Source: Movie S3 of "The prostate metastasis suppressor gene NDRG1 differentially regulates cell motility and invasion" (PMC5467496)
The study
The authors stably knock down NDRG1 with lentiviral shRNA in human prostate cell lines and in HEK293, a non-tumorigenic human line, and compare them with parental cells in tests of adhesion, spreading, migration, actin organisation and invasion.

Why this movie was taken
It is a close view of the leading edges of live HEK293 cells, to compare actin dynamics with and without NDRG1. Left panel ("HEK293"): parental cell. Right panel ("HEK293 KD"): NDRG1-knockdown cell. Both stably express Lifeact-RFP, which binds polymerised actin; it is shown in greyscale, brighter meaning more signal. Cells were on glass-bottom dishes, imaged on a Zeiss LSM780 confocal with a 63x/1.4 objective. Each panel has a yellow arrowhead whose meaning is not explained; it is at the same place in the first and last frames. No clock or scale bar is visible in those frames, and the frame interval for this movie is not clearly stated. Many frames in the file are repeats.

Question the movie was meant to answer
How do the cell edge and its polymerised actin behave over time in parental and NDRG1-knockdown cells, and do the two differ?

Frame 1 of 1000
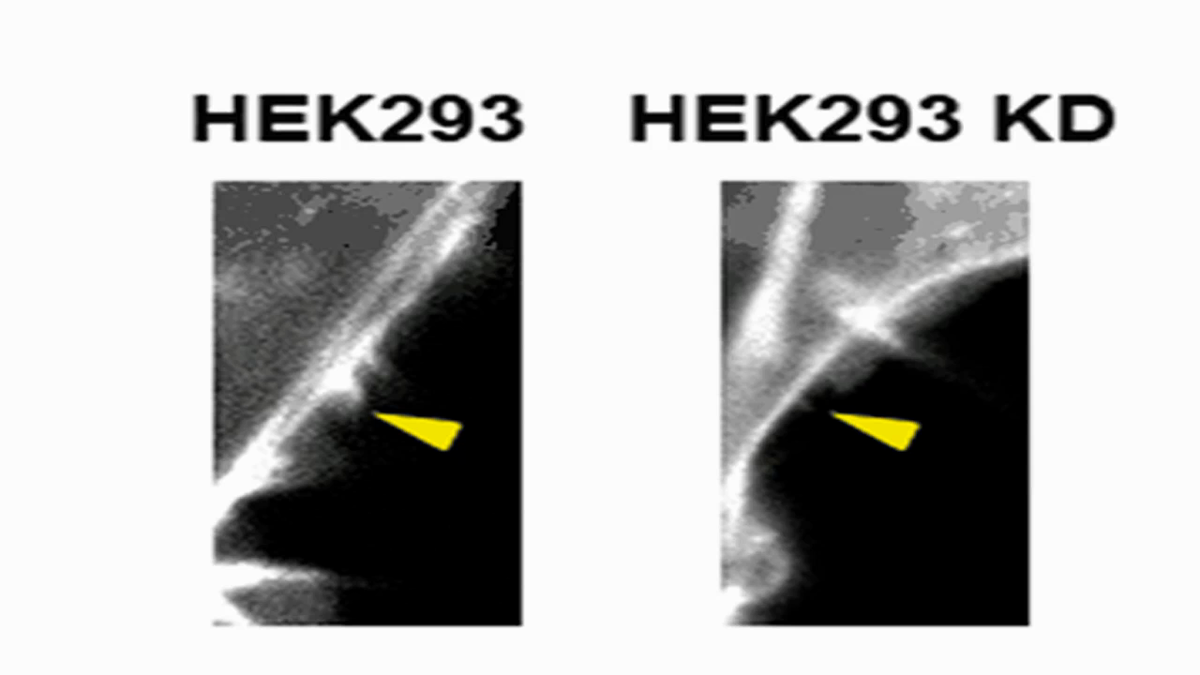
Each cell's edge is set by a balance between actin assembly, which pushes the membrane outward, and contractile actin bundles, which brace it and pull inward. In migrating cells generally, Arp2/3-branched networks drive thin lamellipodia, parallel filaments drive spikes, and myosin II tightens bundles anchored at adhesions. Lifeact-RFP reports where filaments are concentrated, but not their turnover or whether myosin is pulling. The comparison asks whether losing NDRG1, a cytoplasmic protein linked to trafficking and cell motility, shifts this balance.

The parental cell is braced by a thick, nearly straight, partly doubled bundle along its margin. Beside the arrowhead, a dense actin knot carries a short projection, and dim veils lie outside the bundle, probably thin lamellipodia with sparse actin. A bright spike emerges further along.

The knockdown cell has a slimmer marginal bundle bowed inward, a shape typical of an edge under tension between anchor points, plus a separate thick bundle deeper inside. A bright spike-like actin structure crosses the margin, with a faint veil beside it near the arrowhead, and a rounded bulge further along could be a ruffle or bleb.

Both edges therefore combine bundles with small protrusions. One still frame cannot show which are growing, and one cell each cannot establish an NDRG1 effect.

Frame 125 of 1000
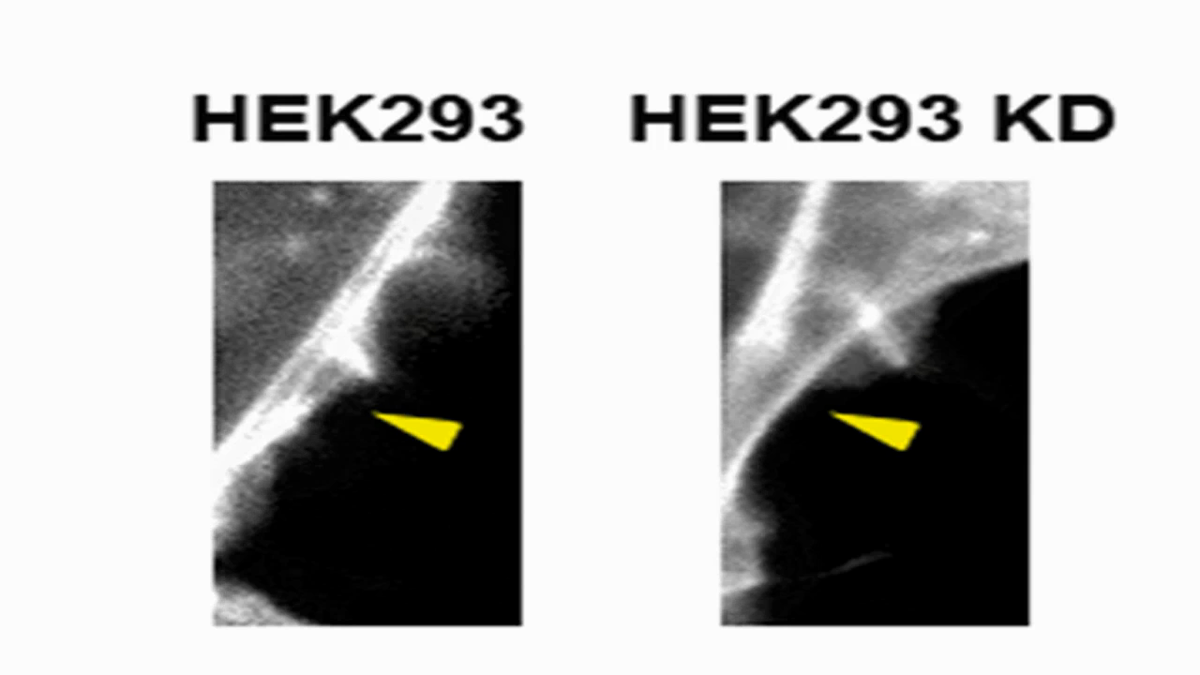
In both cells, a long-lived actin bundle holds the edge while short-lived protrusions are built and lost outside it. Assembly is not yet producing an advance, and the parental edge is even losing ground.

The parental bundle draws inward by about half its width, with internal actin moving the same way, so the cell margin may be contracting, although drift is possible. Outside it, small ruffle-like projections form. The veil beside the arrowhead develops a straight, actin-rich outer rim, then draws back, leaving the dense knot as a pointed projection. Retraction or folding could both explain this. Meanwhile a veil spreads further down the margin where the separate bright spike has disappeared, and a broad, dim one emerges at the opposite end, so protrusive activity shifts along the edge.

The knockdown cell's bowed bundle barely moves. Its veil expands beside a lengthening spike, shrinks, then partly reforms on both sides of a shorter, reoriented spike. The bright actin node at the spike's base persists, probably as an anchor or repeated assembly site. A thin process also appears near the shrinking bulge, perhaps a filopodium or retraction fibre.

Protrusion looks more distributed in the parental cell, but that may be local variation.

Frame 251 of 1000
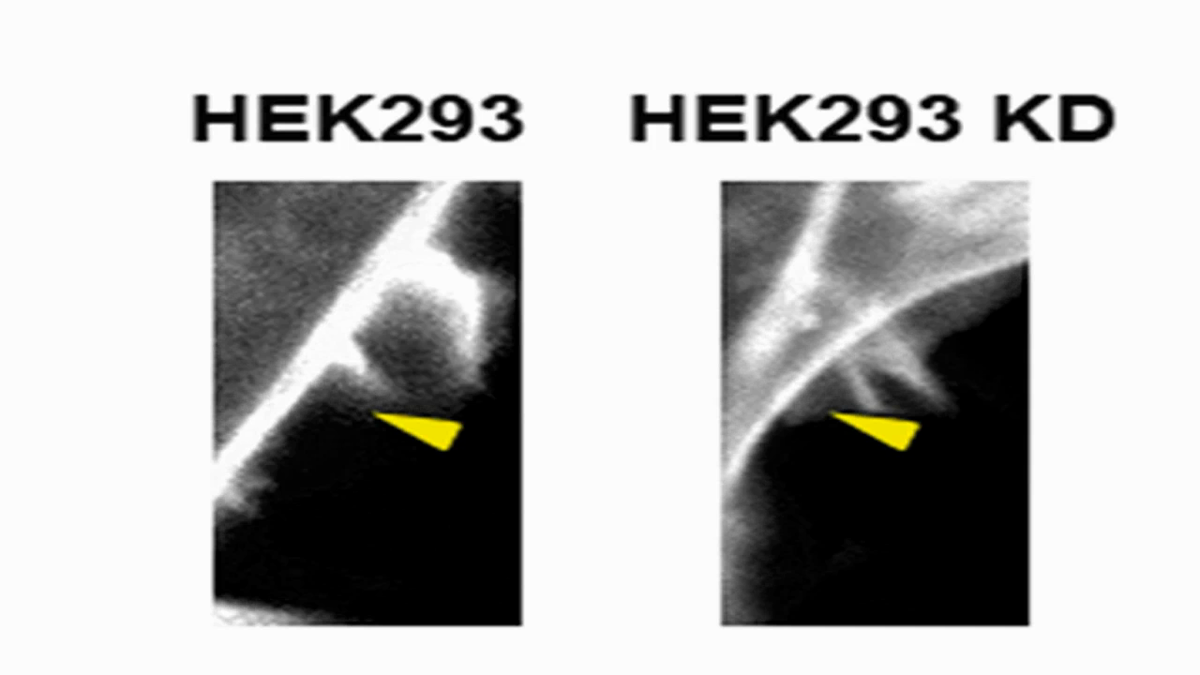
The parental cell's dim veil swells into a rounded lobe before much actin appears at its border; a bright rim then builds around it, thickens and pulls inward, becoming jagged. That order resembles a bleb cycle, in which membrane expands with sparse actin, cortex reassembles and myosin contracts it, but a lamellipodium folding back into a ruffle would look similar, and myosin and height are not shown. The veil at the other end withdraws, leaving small spikes, while the doubled bundle merges into one narrower cable, probably by bundling or tightening, and its inward retreat comes to a halt. The pointed knot persists.

The knockdown cell instead spreads a low veil along its bowed margin, and its single spike gives way to a fan of two or three, consistent with parallel filaments bundling within a branched sheet. The bright node at the spike's base stands out less from the margin, but that site remains actin-rich, so it can still be an anchor or repeated assembly site. The thin process fades.

Both edges stay dynamic around a bundle that is now nearly stationary; here they differ more in protrusion form than in whether protrusions are made.

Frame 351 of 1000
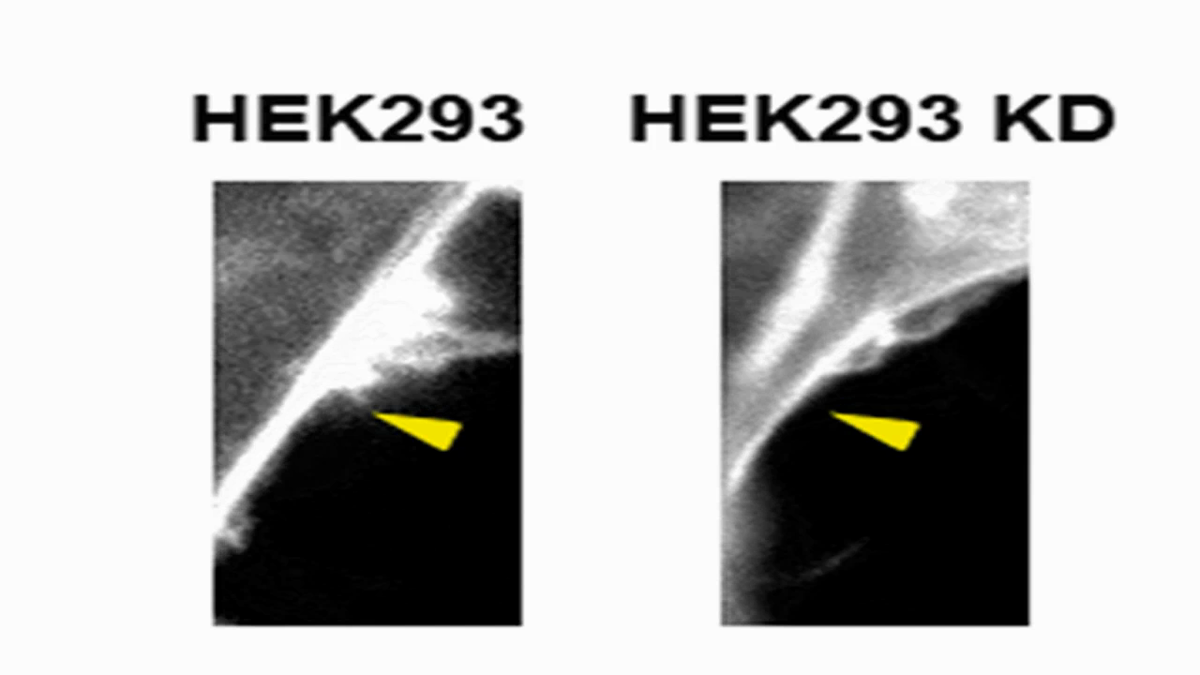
Both cells are now taking their protrusions back, but the parental cell rebuilds one from the remains. Its lobe shrinks as the actin-rich rim folds toward the cable, and rim and pointed knot merge into one dense mass. This fits contraction or ruffle folding, with inward pull outpacing assembly. The rim's outer arm survives as a spike that swings away from the arrowhead, lengthens and gains a dim web, suggesting renewed assembly, although tension or unfolding could also extend it. The cable splits into two strands again beyond the mass, so the earlier merging was reversible.

The knockdown cell's fan shortens and its veil collapses onto the margin, leaving a bright knot and small loops, probably folded membrane or compacted filaments. A faint, thin process reappears away from this site, while the deep bundle persists.

Both margins shift slightly outward, more clearly in the parental cell, but slow advance cannot be separated from drift. The knockdown edge is quieter now, possibly just between cycles.

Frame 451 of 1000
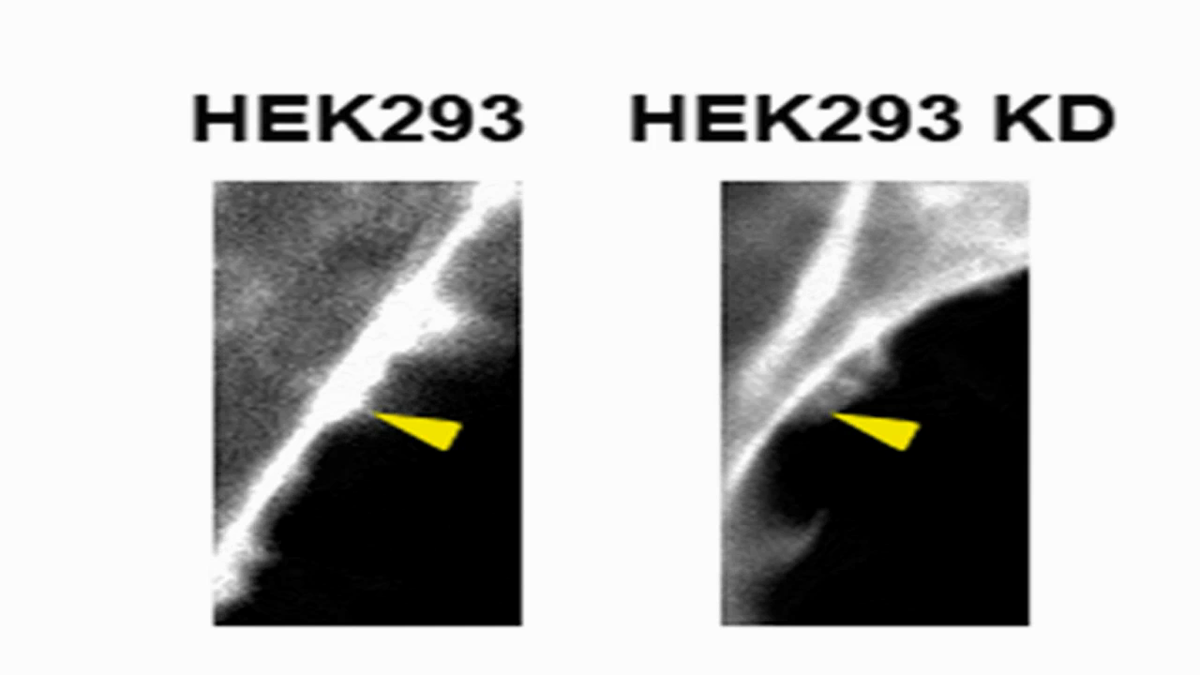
The parental cell breaks down its rebuilt protrusion while starting another beside it, and its whole edge is now advancing. The webbed spike first condenses into a thin, bright process, then quickly shortens to a stub, consistent with filament bundling followed by disassembly or retraction. A dim veil spreads next to the stub, gains a bright actin patch and draws into a blunt point. This repeats the earlier order, sparse veil first and dense actin later, but still fits either a ruffle or a bleb. The dense mass thins against the cable, so its actin is probably being dismantled or drawn into the bundle, while small ruffles spread along the margin beyond the arrowhead. The cable itself moves outward by most of its width, clearly further than before, through cell advance or drift.

The knockdown cell loses its remaining loops, then pushes out a new small, ruffled veil beside the arrowhead, supporting a pause between cycles. Its margin stays put, but the deep bundle slides sideways through the cell by about half its width. The thin process shortens and curves as a dim sheet fills in behind it, so it may be the rim or rib of a protrusion rather than an isolated filopodium or retraction fibre.

Both cells reuse nearby sites; the parental protrusions remain denser in Lifeact here.

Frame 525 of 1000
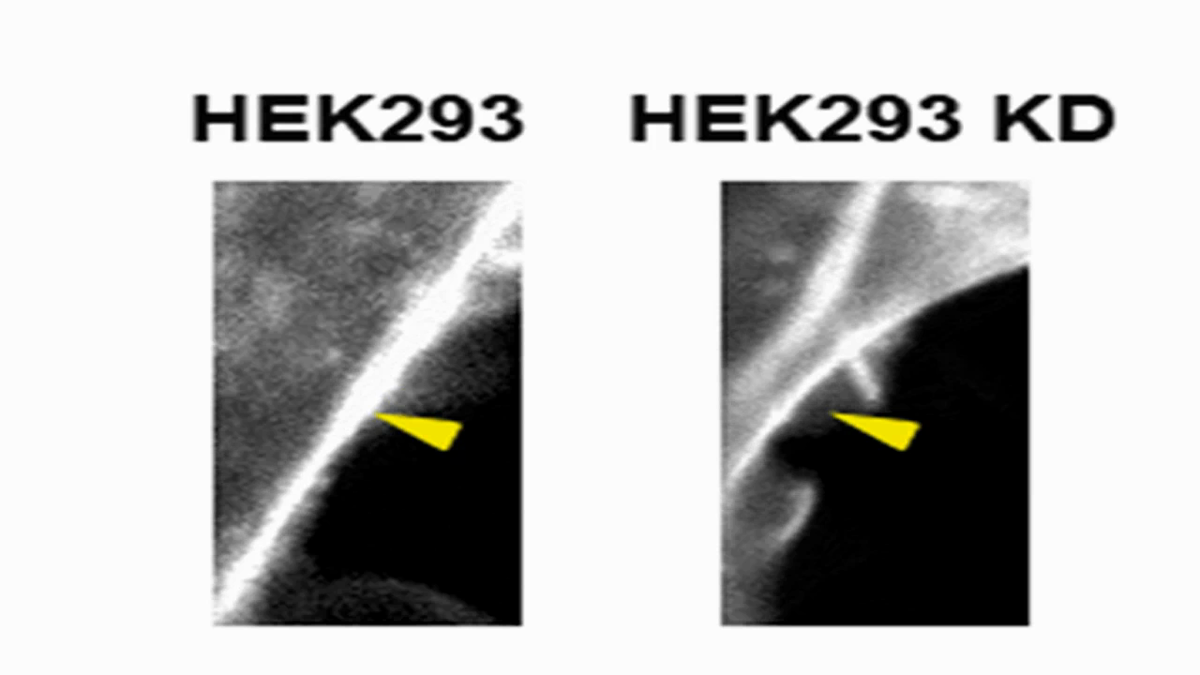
The parental cell dismantles its dense protrusions and returns to a smoother, cable-braced edge, which advances by almost another cable width. The blunt point and the mass beside the arrowhead shrink into a tapered thickening, while the small ruffles further down flatten. Their actin may be disassembling or being pulled into the cable, which Lifeact cannot distinguish. A dim veil then spreads beyond the arrowhead, and a faint, broad arc appears abruptly off the far end of the margin. The arc could be a new actin-poor lobe or bleb, or part of a neighbouring cell.

The knockdown cell condenses its ruffled veil into a triangular point and then a narrow spike that lengthens, consistent with filaments bundling within the sheet and continuing to assemble, although folding could contribute. At its other protrusion, the thin process was there before the sheet; now it bends around the filled-in sheet as a brighter, hooked rim. This supports the rim interpretation, but here a filament rib came first, then the sparse sheet, then denser actin, which differs from the parental lobe's veil-first order.

The earlier contrast in protrusion density has now reversed, so it probably reflected cycle phase rather than a fixed NDRG1 effect.

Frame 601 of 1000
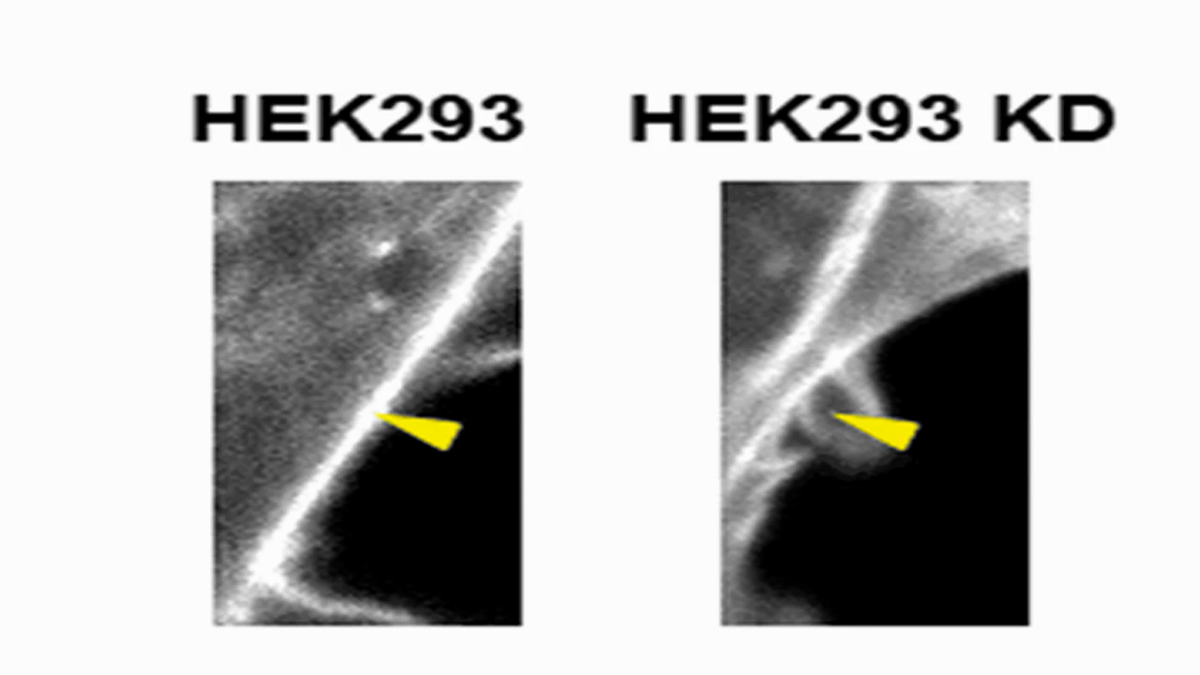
Both cells reinforce actin-poor protrusions with denser actin, then begin drawing some of them back. In the parental cell, the faint arc quickly gains a bright rim joined to the cable at a dense node, then flattens. This favours a lobe of the same cell over a neighbour, although cell contact remains possible. Sparse expansion, rim assembly and withdrawal fit a bleb cycle, but a ruffle is not excluded. The veil beyond the arrowhead also develops a bright outer rib, while the cable slims, perhaps by tightening or losing filaments. Two actin-rich puncta appear inside the cell beside a darker patch, possibly around a vesicle, though their identity is unknown.

In the knockdown cell, the spike lengthens into a rib, and only then does a dim veil spread between it and the hooked rim; the veil rounds up with a brighter border. The hooked rim joins the margin and collapses into layered strands, probably by folding, as a dim lobe emerges further along.

Later reinforcement by actin is thus shared, but the knockdown sheet grew beside filament ribs that already existed, whereas the parental arc began almost without them. That would suit a lamellipodium with microspikes better than a bleb, although one event cannot be assigned to NDRG1.

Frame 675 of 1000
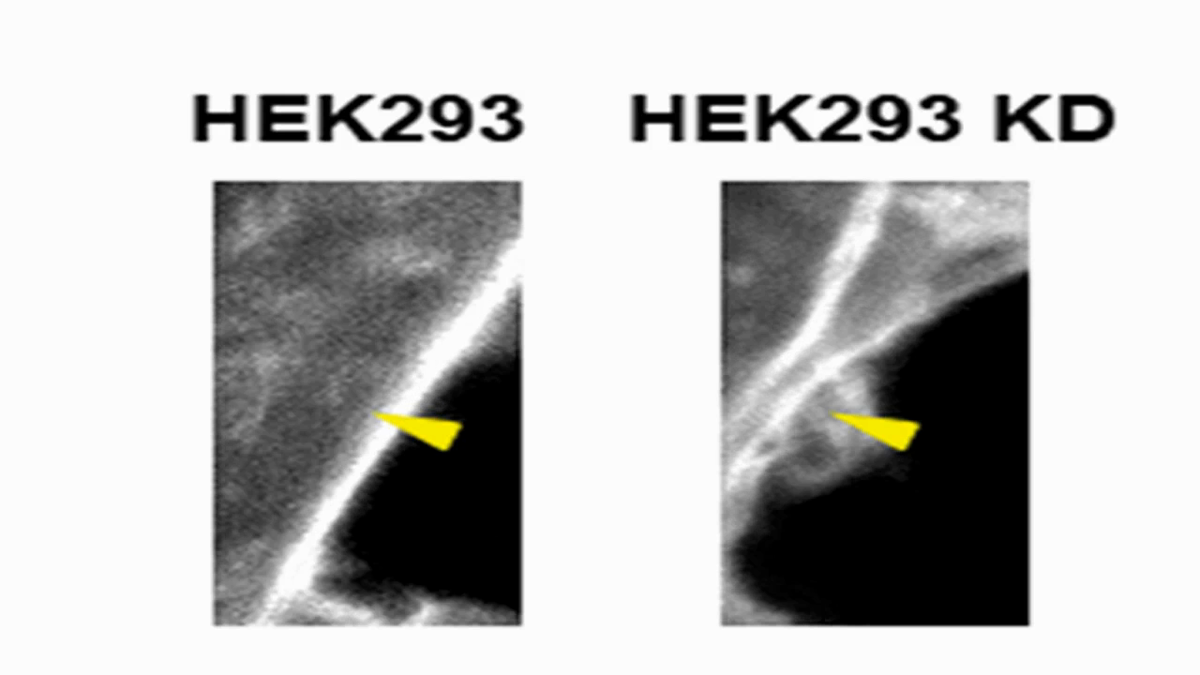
The parental cell folds its protrusions back and reinforces the cable, so the earlier slimming was reversible. The ribbed veil beyond the arrowhead first dims, then shrinks to a narrow skirt as the neighbouring cable thickens. This suggests that protrusion actin is drawn into the bundle, although local assembly or a focus change could also thicken it. At the dense node, a small veil forms while the adjoining lobe's smooth rim becomes uneven and jagged, consistent with folding or contraction. The whole cable moves outward by about its own width, which could be advance or drift. The internal puncta fade, through disassembly or by leaving the focal plane.

The knockdown cell keeps its main protrusion but remodels it: the rounded veil becomes angular, then a broader, looped sheet with dense internal folds, more like ruffling than simple bleb inflation. Its layered strands compact into the margin. Further along, the bowed bundle loses Lifeact and a dark gap opens just inside the thin outer edge, so the bundle is probably loosening or splitting there, while a small ruffle rises briefly outside it nearer the main protrusion.

The knockdown edge now looks more protrusive, but the two cells may simply be at different phases.

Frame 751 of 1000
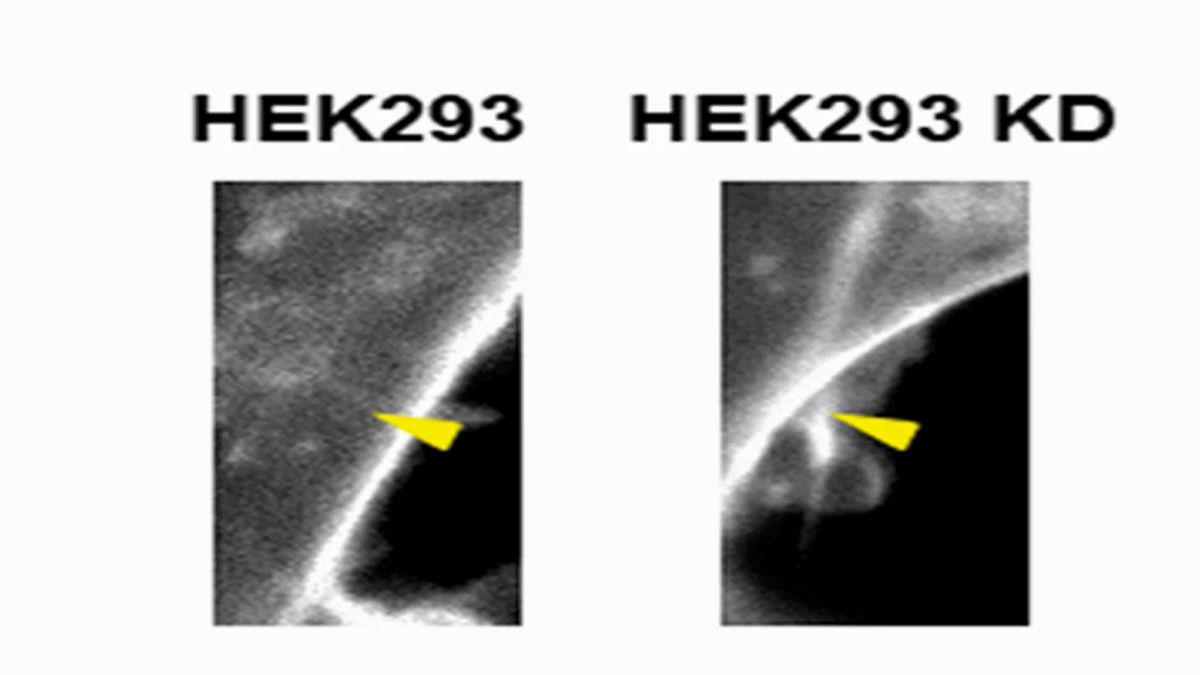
The parental cell holds a quiet, cable-braced edge, while the knockdown cell rebuilds its protrusion around a new actin rib. In the parental cell, the skirt beyond the arrowhead recedes as the cable slims and edges outward, so the earlier thickening was temporary. A faint, thin process then emerges beside the arrowhead, perhaps an early filopodium or a narrow veil seen edge-on. The lobe at the dense node keeps its actin-rich rim. A bright internal patch becomes a short streak and vanishes, either disassembling or leaving focus.

In the knockdown cell, the folded sheet smooths into a veil with a pointed corner. A rib brightens through it and extends as a spike, consistent with filament bundling; its base then stays dense while the sheet rounds into loops on both sides. A second low veil spreads along the margin. The layered strands merge into one smooth marginal cable as the deep bundle dims and blurs, suggesting reorganisation, though a focus change could explain the dimming.

The knockdown cell is again more protrusive here, but alternating phases remain a sufficient explanation.

